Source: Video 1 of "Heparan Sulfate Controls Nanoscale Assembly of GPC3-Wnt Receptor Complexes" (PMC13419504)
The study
The authors use confocal imaging, photobleaching, single-molecule tracking and MINFLUX nanoscopy to examine how GPC3, a GPI-anchored heparan sulfate proteoglycan, is arranged and behaves at the surface of cultured human hepatoma cells, and how this relates to Wnt3a signalling.

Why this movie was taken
It is an example of the FRAP (fluorescence recovery after photobleaching) assay. A Hep3B cell line lacking its own GPC3 (Hep3B-GPC3-KO, SC22) was made to express mCherry-tagged GPC3 for 36 hours; red shows mCherry-GPC3. A rectangular region on the cell membrane was bleached with a short laser pulse at maximum power. The cyan box probably marks this region, though no label says so. Single panel, Zeiss LSM780 confocal, 63x oil objective, 594 nm laser; stated interval 0.48 s, about 150 s in total. The printed clock (min:s) runs from 0:00 to 2:29. Scale bar 5 µm.

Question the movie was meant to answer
What happens over time to the mCherry-GPC3 signal in the bleached membrane region, and what does that say about whether GPC3 moves?

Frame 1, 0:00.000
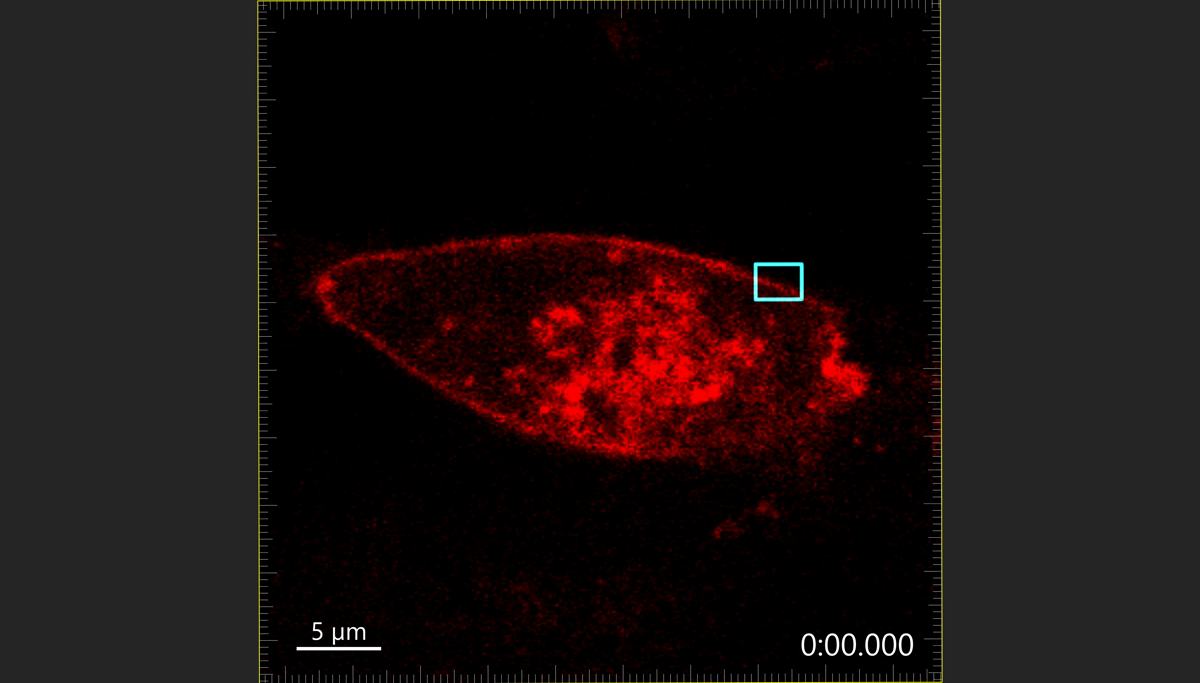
This Hep3B hepatoma cell lacks its own GPC3, so the signal comes from the mCherry-GPC3 it has made over the past 36 hours. Glypicans are known to be folded and given their GPI anchor in the ER, receive heparan sulfate chains in the Golgi, and travel to the surface. There the lipid anchor holds them in the outer leaflet while the sugar chains can bind ligands such as Wnts. With no transmembrane segment, GPC3 could slide sideways in the membrane, unless clusters, matrix or binding partners hold it.

The cell now shows both pools. GPC3 lines the plasma membrane as a thin, nearly continuous rim, while a large, patchy internal store is probably ER, Golgi and vesicles, with some endocytosed or lysosomal protein possible. The bright patch at the blunt end may be folded membrane or a cell contact, where more surface is stacked in the optical section.

The membrane crossing the boxed region, about 3 µm long, still carries GPC3 continuous with its neighbours, so it appears unbleached. GPC3 tapers along this stretch toward the blunt end: it is already only about two-thirds as bright as the long-body rim, so recovery must be judged against this starting level. Bleaching will destroy fluorescence there without removing the protein. Any return must then come mainly from unbleached GPC3, either diffusing along the membrane or delivered from inside; a lasting gap would indicate immobile molecules.

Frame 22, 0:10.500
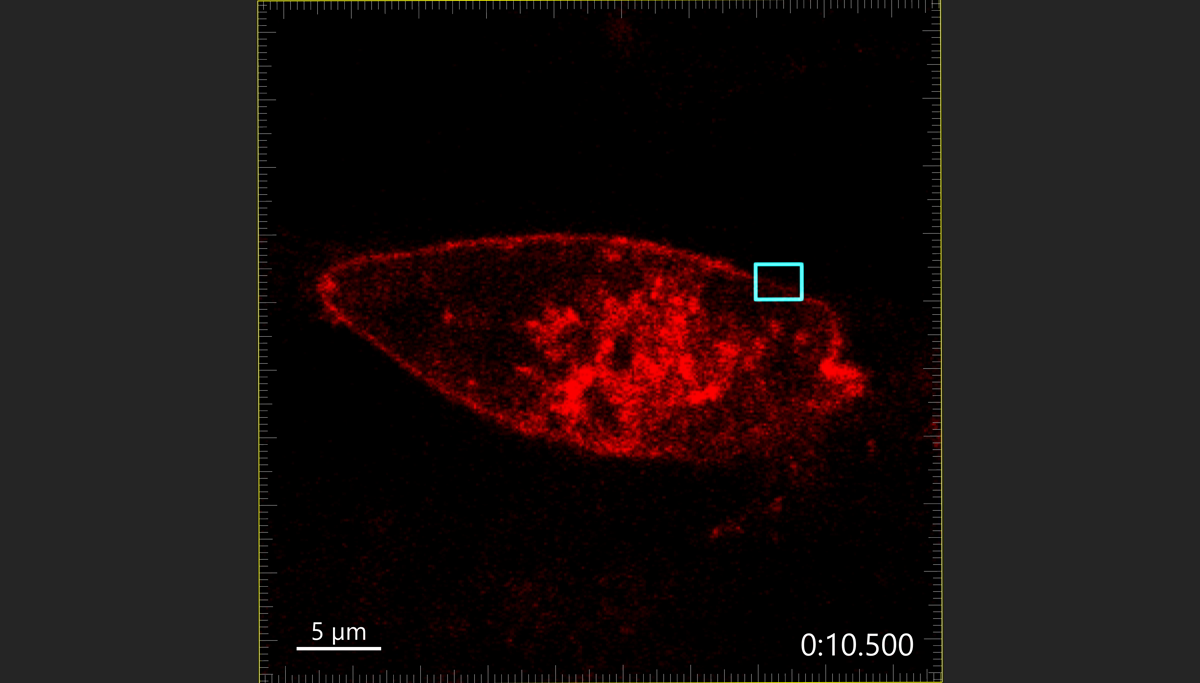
The laser has destroyed the mCherry on GPC3 in the boxed membrane. By 0.5 s the rim there has fallen to about a fifth of its starting level, while the rest of the surface and the internal store stay bright, so this is local bleaching rather than a general loss of GPC3. The darkened molecules are presumably still anchored there, mixed with any that escaped.

GPC3 signal then begins to return. It averages about a quarter of the starting level over the first 3 s and a little over a third by 3.5–10.5 s, although the trace in any one frame is close to the noise. The half of the box nearer the long cell body leads, as expected if unbleached GPC3 slides in from that richer rim. Some of this early gain could instead be mCherry leaving a reversible dark state, a known trap in FRAP with fluorescent proteins (PMC4169462). A freely diffusing GPI-anchored protein, often near 0.5–1 µm²/s in other cells, would probably have refilled more than half the gap by now, so GPC3 moves but seems slowed.

Inside the cell, a GPC3 spot sits roughly 2 µm beneath the gap, and a second one separates from the edge of the internal store near 10 s. Neither reaches the surface; they are probably endosomes or carriers.

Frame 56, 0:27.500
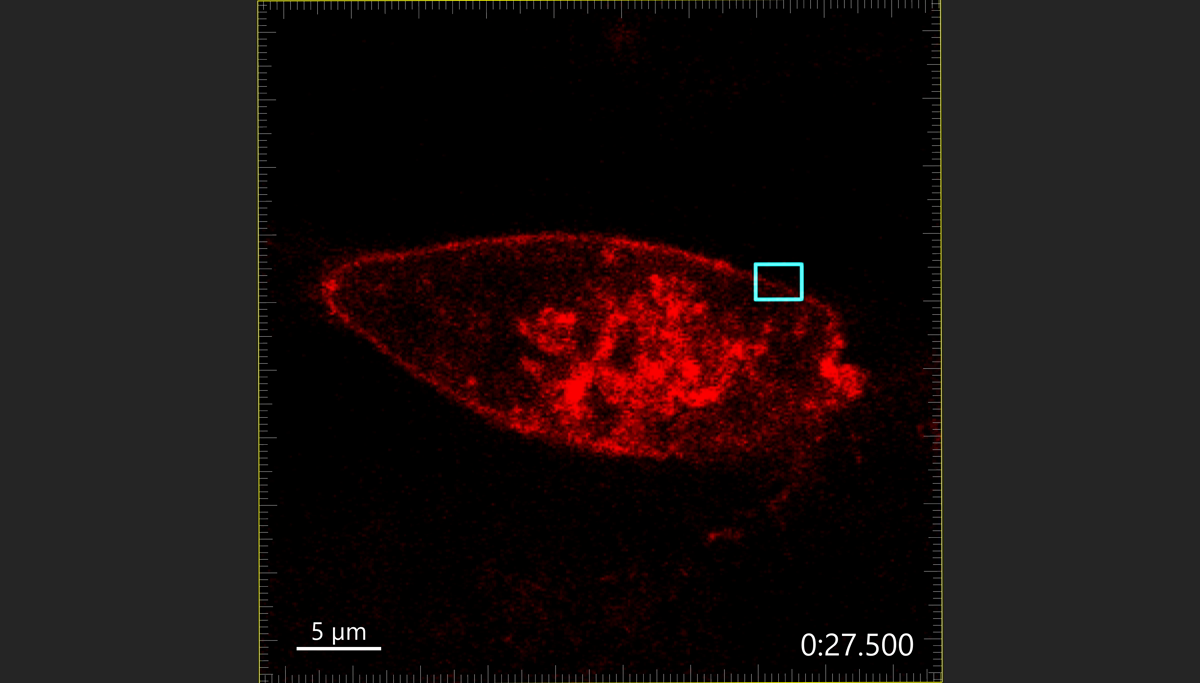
GPC3 keeps returning to the bleached membrane, slowly. Averaged from about 11 to 27.5 s, the boxed membrane holds a little over 40% of its starting signal, up from a little over a third in the preceding seconds, while the unbleached rim on both sides stays steady. A general change of focus would have altered those neighbours too, so unbleached GPC3 entering the gap is the better reading. The end of the box facing the long cell body remains ahead of the end facing the blunt end.

The pace is slow for a lipid-anchored protein. Clustering or heparan sulfate binding could hold GPC3 back, and its bulky extracellular part may add drag: in trypanosomes, enlarging a GPI-anchored coat protein slowed its diffusion about threefold without reducing its mobile fraction (PMC5387117). These frames cannot separate those causes.

The internal store is also trafficking. A short, elongated GPC3-bearing structure leaves its edge and crosses the clear cytoplasm toward the blunt end, probably an endosome or tubule. It stays about 2 µm or more from the surface, so it does not visibly supply the gap. Below the blunt end, a faint GPC3-bearing strand becomes more continuous, probably a thin protrusion or retraction fibre.

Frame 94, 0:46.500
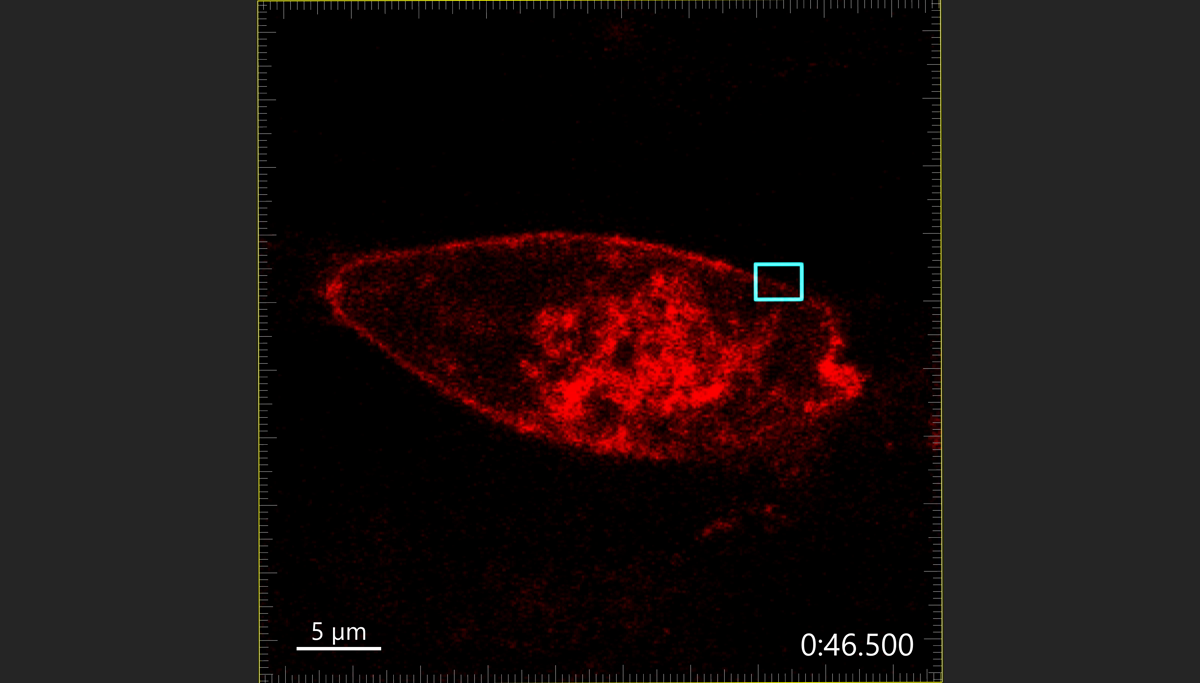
GPC3 in the bleached membrane has climbed to about half its starting level, averaged from 28 to 46.5 s, against a little over 40% before. The gain is too small to judge in one noisy frame, but the unbleached rim does not brighten with it, so it is local. The long body's rim remains brighter than the box, as it was before the pulse. The stretch just outside the box toward the long body also lost some signal at the pulse and has hardly changed, so the bleached zone extends a little past the box.

About a third of the lost signal is now back. If all the GPC3 were mobile, this would imply diffusion below about 0.1 µm²/s, slow for a GPI-anchored protein. A faster mobile pool among held molecules would fit too.

The elongated GPC3 structure near the blunt end swings back toward the internal store and is lost by about 42 s, without reaching the surface. As this interval ends, another faint patch appears beneath the bleached membrane. Secretory or endosomal membranes therefore move to and fro here, or pass through the optical section.

The strand below the cell arches and its link toward the cell is no longer visible; its two brighter parts stay joined by a faint line, so bending out of focus is likelier than breakage.

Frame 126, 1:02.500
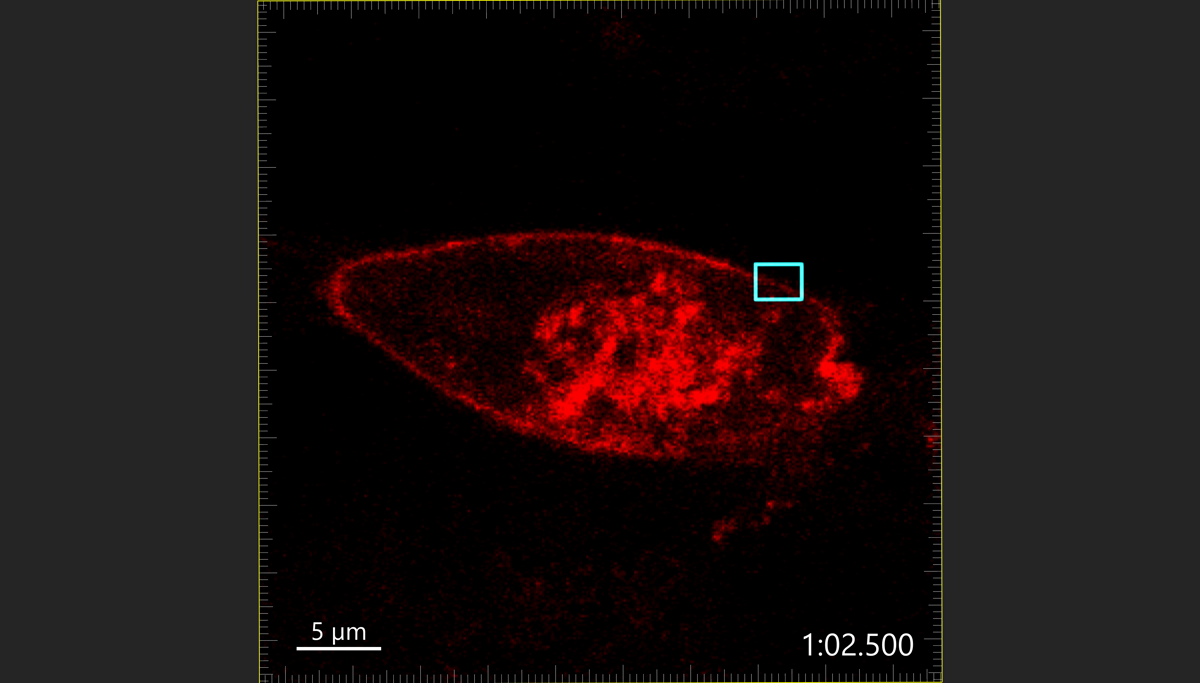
GPC3 is still returning to the bleached membrane, but more slowly. Averaged from 47 to 1:02.5, the boxed stretch carries a little over half its starting signal, only a few per cent above the preceding interval. The end nearer the blunt end now gains some ground, while the middle does not, so part of the change is close to the noise. Either a slow pool is still spreading in, or a mobile fraction is approaching its limit.

Delivery from inside deserves a closer look. A small, elongated GPC3-bearing patch brightens from about 50 s and lies roughly 1.7 µm beneath the bleached membrane at 53 s. It then drifts slightly deeper, to nearly 2 µm, and fades by 1:02.5. It is probably a vesicle or tubule moving through the optical section; no fusion or local burst of surface GPC3 is visible. The main store keeps its overall position while its lobes rearrange.

The strand below the cell separates into beads and then lengthens again, with a compact lower end. That suits a flexible fibre bending through focus, although one optical section cannot exclude breakage.

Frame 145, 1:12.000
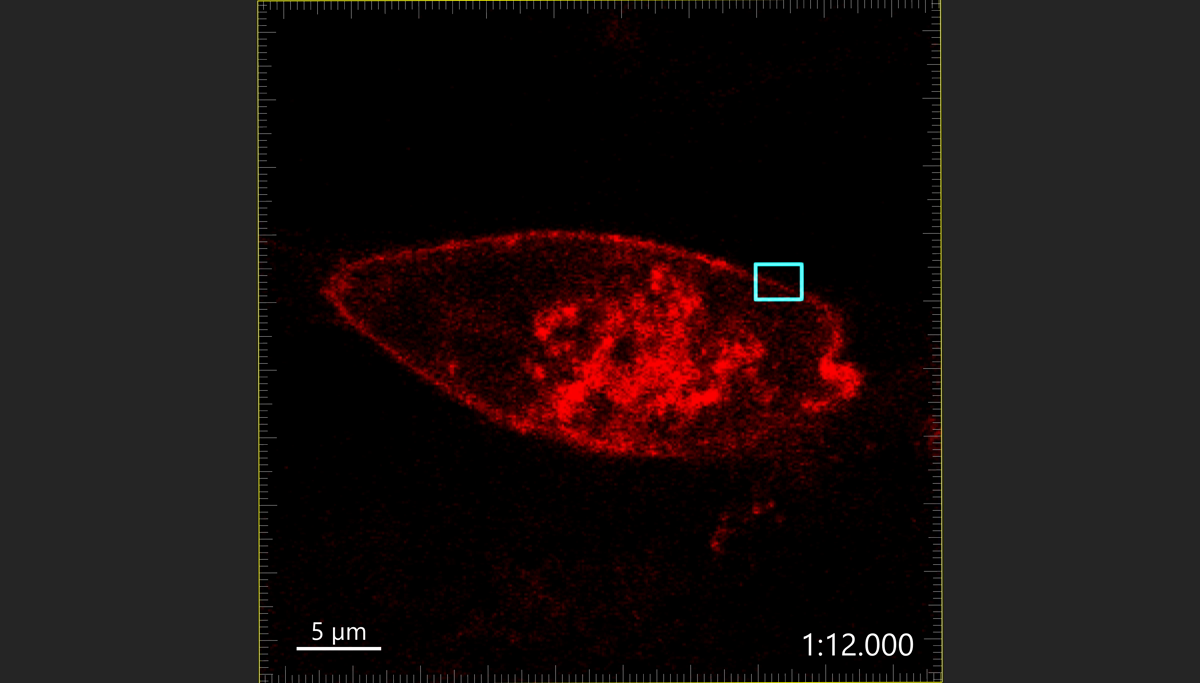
GPC3 now traces the bleached membrane as a thin line through most of the box. Averaged from 1:03 to 1:12 it has reached about 55% of its starting level, continuing the slow rise. The part nearest the blunt end gains most, narrowing the early lead of the part facing the long body, so the gap is evening out along its length. About two-fifths of the signal lost at the pulse is back after 70 s. This shows that a substantial share of GPC3 is mobile; whether the rest is held or merely slower is still open.

The patch beneath the gap is gone from the start of this interval, without a matching bright spot on the membrane. Its disappearance gives no support to delivery by fusion; it more likely moved out of the optical section.

The internal store opens slightly: one lobe resolves into a hooked shape and dark gaps separate its arms, as expected of shifting secretory or endosomal membranes. The cell's tapered tip also narrows, and the bright GPC3 patch there has dimmed compared with the start, so membrane at this end is probably being remodelled.

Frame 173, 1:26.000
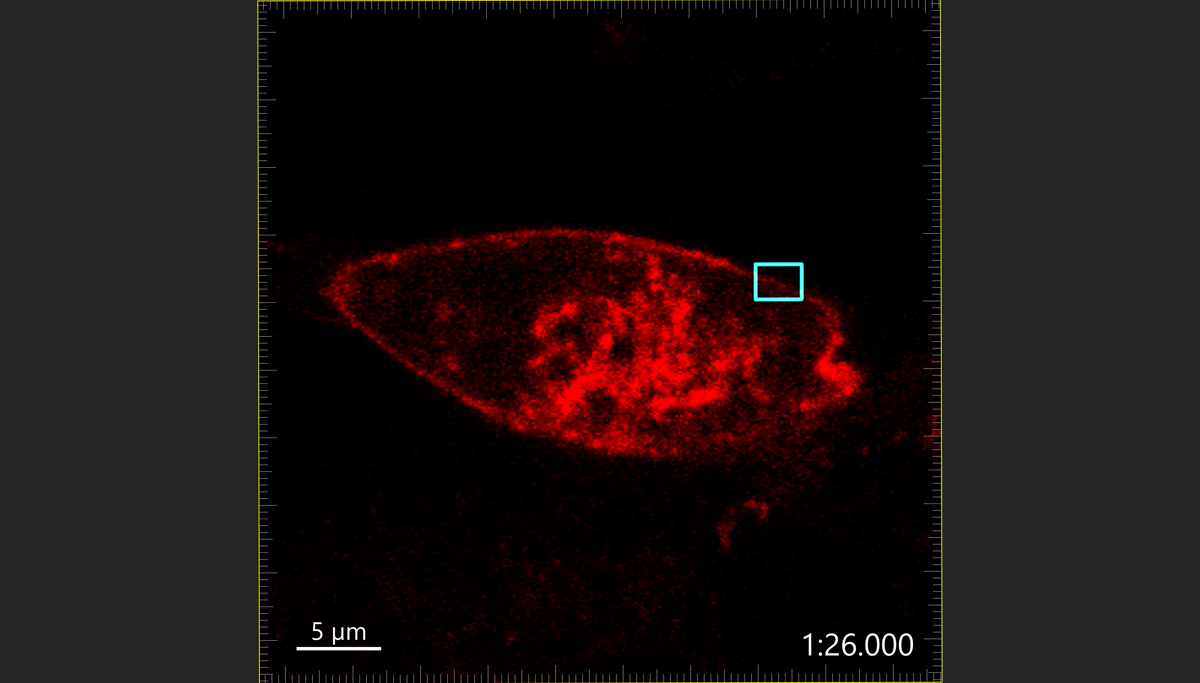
GPC3 makes a further small gain in the bleached membrane. From 1:12.5 to 1:26 the boxed stretch averages about 60% of its starting level, a few per cent above the interval before, even though the line looks broken in single frames. The unbleached rim is steady, so this remains a local return. The rise is flattening, as expected if the easily exchanged GPC3 has largely mixed, but diffusion along a membrane line also slows naturally because the last part must come from farther away. A held population is therefore not yet needed to explain the deficit.

The cell's tapered tip becomes more pointed, and its bright GPC3 patch is now about two-thirds of its early brightness. A thin GPC3-bearing fibre trails outward beside the tip more clearly than before. Probably the edge is pulling back and leaving a retraction fibre behind, although the tip shifting in focus could contribute.

The internal store keeps its hooked lobe, while the arm reaching toward the upper membrane narrows. This is probably gradual rearrangement of secretory or endosomal membranes, with no carrier seen reaching the gap. The strand below the cell draws into a shorter hook, consistent with a flexible fibre bending or partly retracting.

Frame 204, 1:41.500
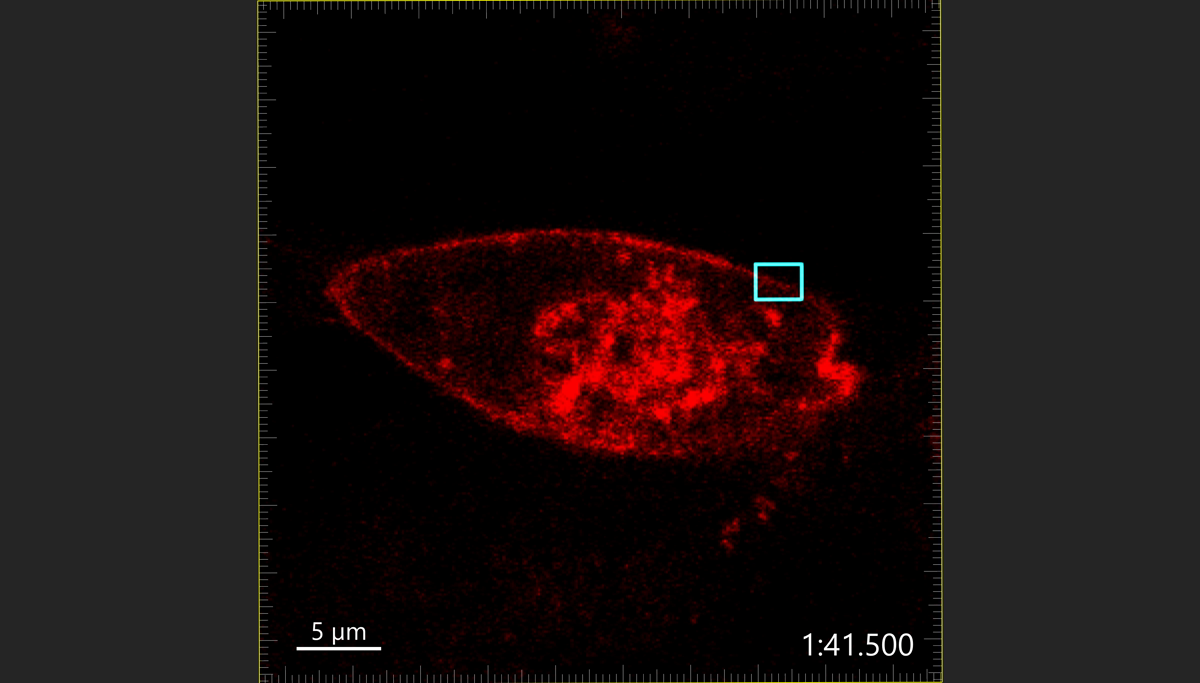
GPC3-bearing membrane inside the cell now moves close to the bleached region, but the surface there does not visibly gain from it. A compact patch appears near the edge of the internal store by about 1:30, roughly 2.5 µm beneath the bleached membrane. It shifts about half a micrometre toward the surface over the next several seconds, then lingers about 2 µm beneath it through 1:41.5. It is probably an endosome, secretory carrier or tubule end; a brief approach along the cytoskeleton is plausible, but so is motion through the optical section. No fusion is seen, and the box signal does not jump as the patch arrives.

About 100 s after bleaching, GPC3 in the box holds at about 60% of its starting level, little changed from the preceding interval. Nearly half of the lost signal has returned and further gain is slow. A remaining held or very slow population fits, as does the long tail of slow diffusion.

The strand below the cell breaks up into beads extending toward the cell, perhaps a retraction fibre seen partly in focus, though real fragmentation remains possible. The fibre beside the tapered tip stays visible.

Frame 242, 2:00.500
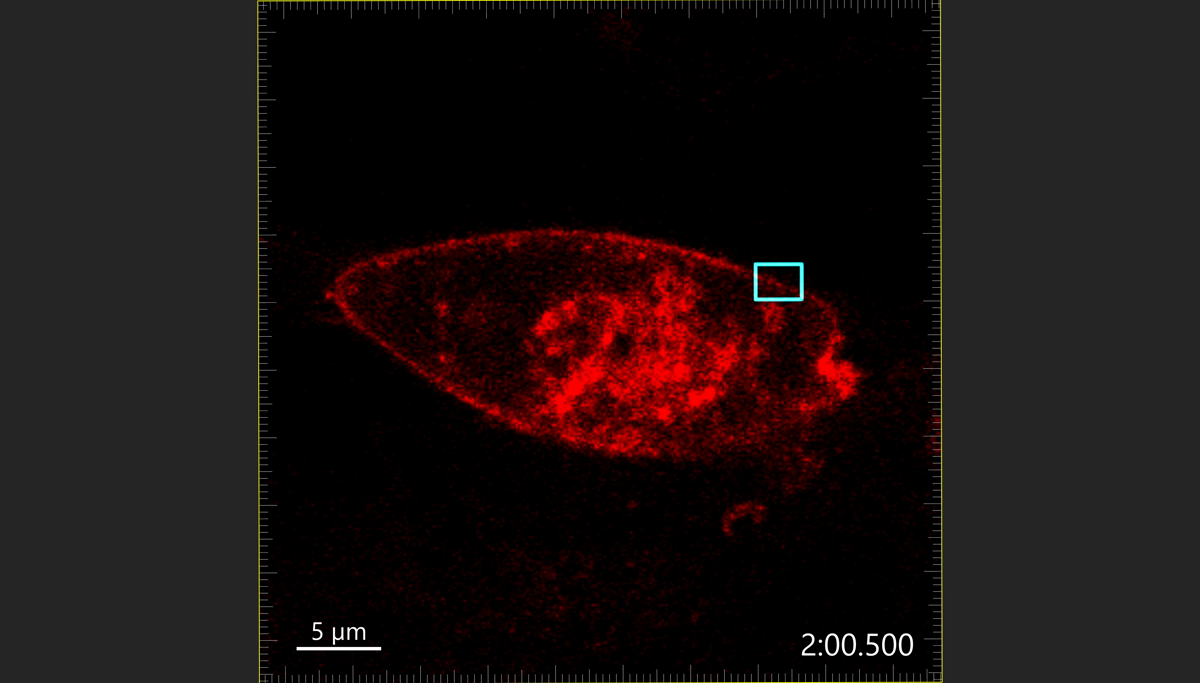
GPC3 in the bleached membrane creeps up to a little over 60% of its starting level, averaged from 1:42 to 2:00.5. About half of the signal lost at the pulse has now come back. Because GPC3 tapered toward the blunt end before bleaching, the box now falls between its deepest loss and the rim beyond it, at roughly four-fifths of that blunt-end rim. The remaining gap from the long-body rim is partly this original taper. Slow exchange of a large share of GPC3, with the rest either held or slower still, is the best reading.

The GPC3-bearing patch beneath the gap lingers, then from about 1:51 lengthens into a short arc reaching back toward the internal store. Its near end comes to about 1.6–1.8 µm from the surface, and by 2:00.5 it is dimmer and more diffuse. That suits a tubule or endosome cluster better than a single carrier about to fuse; the surface above shows no matching burst.

The strand below the cell rejoins into a continuous line by about 1:45, then curls into a small arch, so bending through focus is likelier than fragmentation.

